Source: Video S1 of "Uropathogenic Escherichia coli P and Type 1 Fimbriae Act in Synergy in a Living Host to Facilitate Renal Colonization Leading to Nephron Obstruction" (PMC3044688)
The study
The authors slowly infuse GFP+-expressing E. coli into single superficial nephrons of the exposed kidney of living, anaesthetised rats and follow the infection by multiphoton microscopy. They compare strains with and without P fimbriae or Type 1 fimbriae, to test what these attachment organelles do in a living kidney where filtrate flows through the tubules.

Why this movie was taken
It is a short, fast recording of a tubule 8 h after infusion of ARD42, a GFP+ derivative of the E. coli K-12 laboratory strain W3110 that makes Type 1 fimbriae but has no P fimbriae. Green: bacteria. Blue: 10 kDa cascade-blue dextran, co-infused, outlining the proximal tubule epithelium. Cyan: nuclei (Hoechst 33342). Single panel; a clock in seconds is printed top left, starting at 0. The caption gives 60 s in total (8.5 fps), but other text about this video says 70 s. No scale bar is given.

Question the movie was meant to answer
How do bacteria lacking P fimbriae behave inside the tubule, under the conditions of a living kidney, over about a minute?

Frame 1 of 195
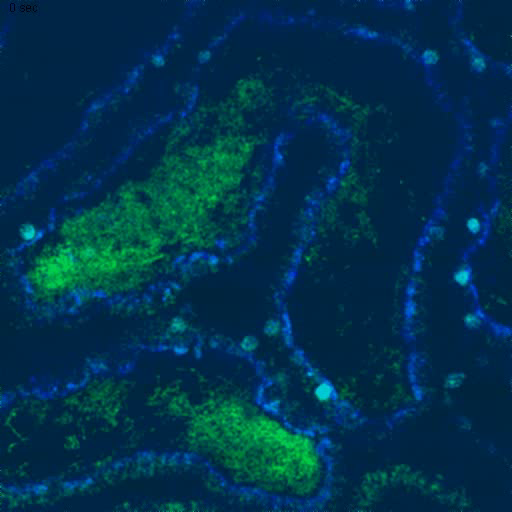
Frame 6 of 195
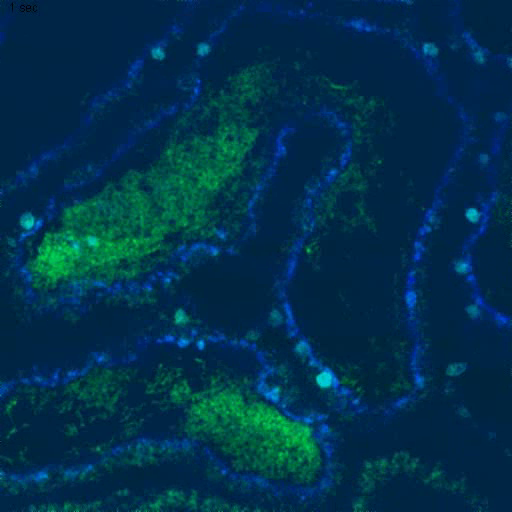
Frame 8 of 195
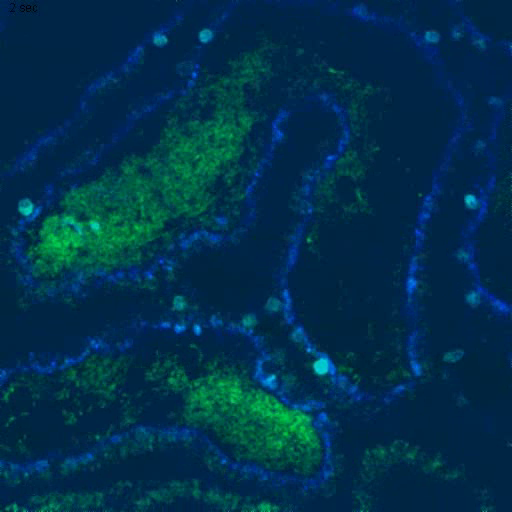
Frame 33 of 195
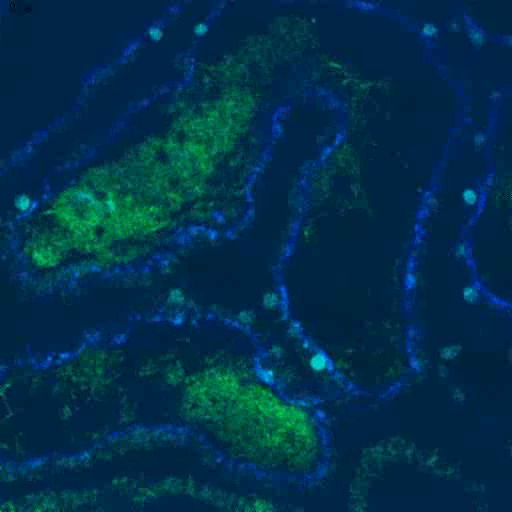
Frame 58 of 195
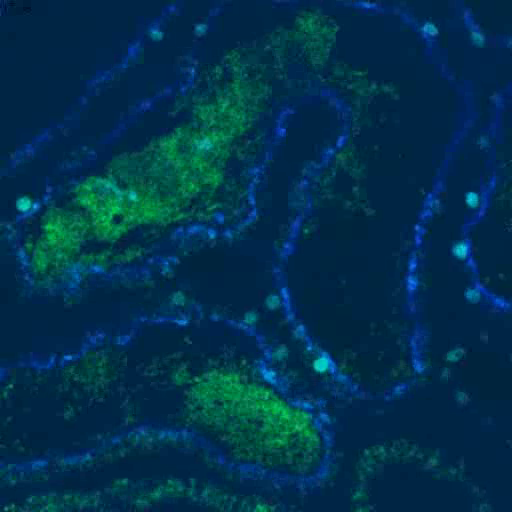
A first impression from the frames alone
A dense bacterial mass creeps along the tubule as a cohesive, decelerating plug while the mass in the neighbouring loop stays in place. The frames show packed bacteria, embedded nuclei and bacteria-free holes moving together past the wall nuclei, fast at first and several times slower by the end. The smaller mass moves only with its tubule. Coherent movement of bacteria, nuclei and holes argues against swimming or dispersed washout. It is also far slower than normal proximal filtrate flow, which is established from other work. By inference, a nearly obstructed lumen with weak residual flow, a relaxing pressure difference or even reflux could drive it. The movie does not show which direction is downstream. The background asks how bacteria without P fimbriae behave in the tubule; coherent creep is neither firm attachment nor free removal.

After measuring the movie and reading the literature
Bacterial clump slides through kidney tubule, slowing down
In one tubule of a living rat kidney, a packed clump of bacteria described as lacking P fimbriae slides along as a plug and slows about two- to threefold over a minute while a neighbouring clump stays put; the paper reports the sliding but not the slowing, the plug-like motion or the stationary neighbour.

What cannot be tested comes first: this is one sliding mass in one tubule, without a flow tracer, pressure or a second P-negative movie, so the drive, direction and role of fimbriae remain inference.

The motion itself is clear. With each frame registered on the epithelial wall, 6 of 6 regions of the dense mass move 80-96 px between frames 13 and 193, and a lumen nucleus travels along, while 2 of 2 wall nuclei show no trend. Across the lumen the speed is flat over 60 px and falls to near zero towards the inner wall in 9 of 9 windows: a plug with a sheared edge. Along the tubule it is not rigid. Early on the rear moves up to 2.4 times faster than material further forward, and only by frame 94 is the speed even. So the mass compresses, or partly moves out of plane, before translating together.

The straight limb slows 2.6-2.8 fold from the first to the last third, irregularly, with a peak near frame 35; the bend does not slow steadily. The clock is illegible after frame 12, so uniform timing is assumed. The neighbouring mass stays within about 5 px of its wall in 23 of 24 sampled frames, and one wall-associated patch stays put.

In 2 of 2 movies of P-positive LT004, masses ride with their walls where matching works. That is consistent with P-fimbrial anchoring but not a controlled comparison. ARD42 makes strong biofilm in plates, consistent with a cohesive plug; a dense passive suspension could do the same. Figure 2B as labelled even shows ARD42 with P-type agglutination and no Type 1, opposite to Table 1, probably a labelling slip but unresolved.

Best explanation: a poorly anchored mass pushed by residual pressure in a nearly blocked tubule (about 0.65). A transient push is the main rival; the speed peak follows the early tissue shift rather than coinciding with it.

The paper already reports the core event as flushing, with a 70 um trace in Figure S1 and 3-4 sightings. Its trace is about twice the displacement of tracked material. At its implied scale, speed falls from about 1 to 0.3 um/s, so 'flushing' describes slow slip. The nearest other paper opened, the group's tubule-on-chip, shows flow-resistant microcolonies, not sliding plugs. What is left as new is kinetic detail from a single case.

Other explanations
1. Tissue or stage motion: rejected; motion is against the wall, and wall nuclei and the small mass do not share it; it runs at 3.5 px/s in a window with only 0.8 px of tissue shift (frames 31-40). Under 0.02.
2. Focus change in an oblique mass: not the main cause, since nuclei and holes travel continuously and wall structure stays matched; it may add to the front's advance and to the early rear-front difference. Under 0.05 as whole cause.
3. Uneven frame timing: not excluded for the slowing. A clock error would scale all regions equally; the ratio of rear to front speed changes from about 2.4 to 1, so it cannot explain everything. About 0.1 for most of the slowing.
4. Transient push (disturbance of the exposed kidney, relaxing trapped pressure): compatible with the decay and with the 28 px tissue shift at frames 1-10; but the speed peak at 31-40 comes after the shift ended. About 0.2.
5. Reflux: direction unknown; about 0.1, overlapping with 4.
6. Growth or swimming: parallel translation with nuclei and holes argues against; under 0.02.
Why the small mass stays (same nephron or not, adhesion, blocked end) is untested.

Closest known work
PMC3044688 (source; opened): the same mass moving, called flushing. New beyond it: speed over time, plug profile with sheared edge, stationary neighbour, trace-versus-material mismatch.
PMC10117878 (opened, passages): nearest other paper; same group's tubule-on-chip; PapG for early adhesion, FimH-dependent 3D microcolonies resistant to flow. Same adhesion logic; differs in showing single cells and microcolonies, with no sliding lumen-filling mass in the passages read.
PMC8988037 (opened, passages): intravital review citing the model; no plug movement in those passages.
PMC4538384 (abstract only): bacterial flocs in creeping flow stick and shear into streamers, in vitro; different outcome.
PMC4136485 not available. Searches in checks gave no other sliding bacterial plug in a nephron.

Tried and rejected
Tissue drift as cause. A rigid one-piece body along its length: rejected for the early windows. Fixed-template tracking of the whole big mass fails outside about frames 40-150. Wall boxes at image edges or with poor match not used. Chained tracking of the small mass drifted several px and differed with step size; replaced by direct matching. One bend-strand control failed. A check's exponential fit crashed; the refit gives 27-33 s, poorly constrained. Clock reading after frame 12 failed.

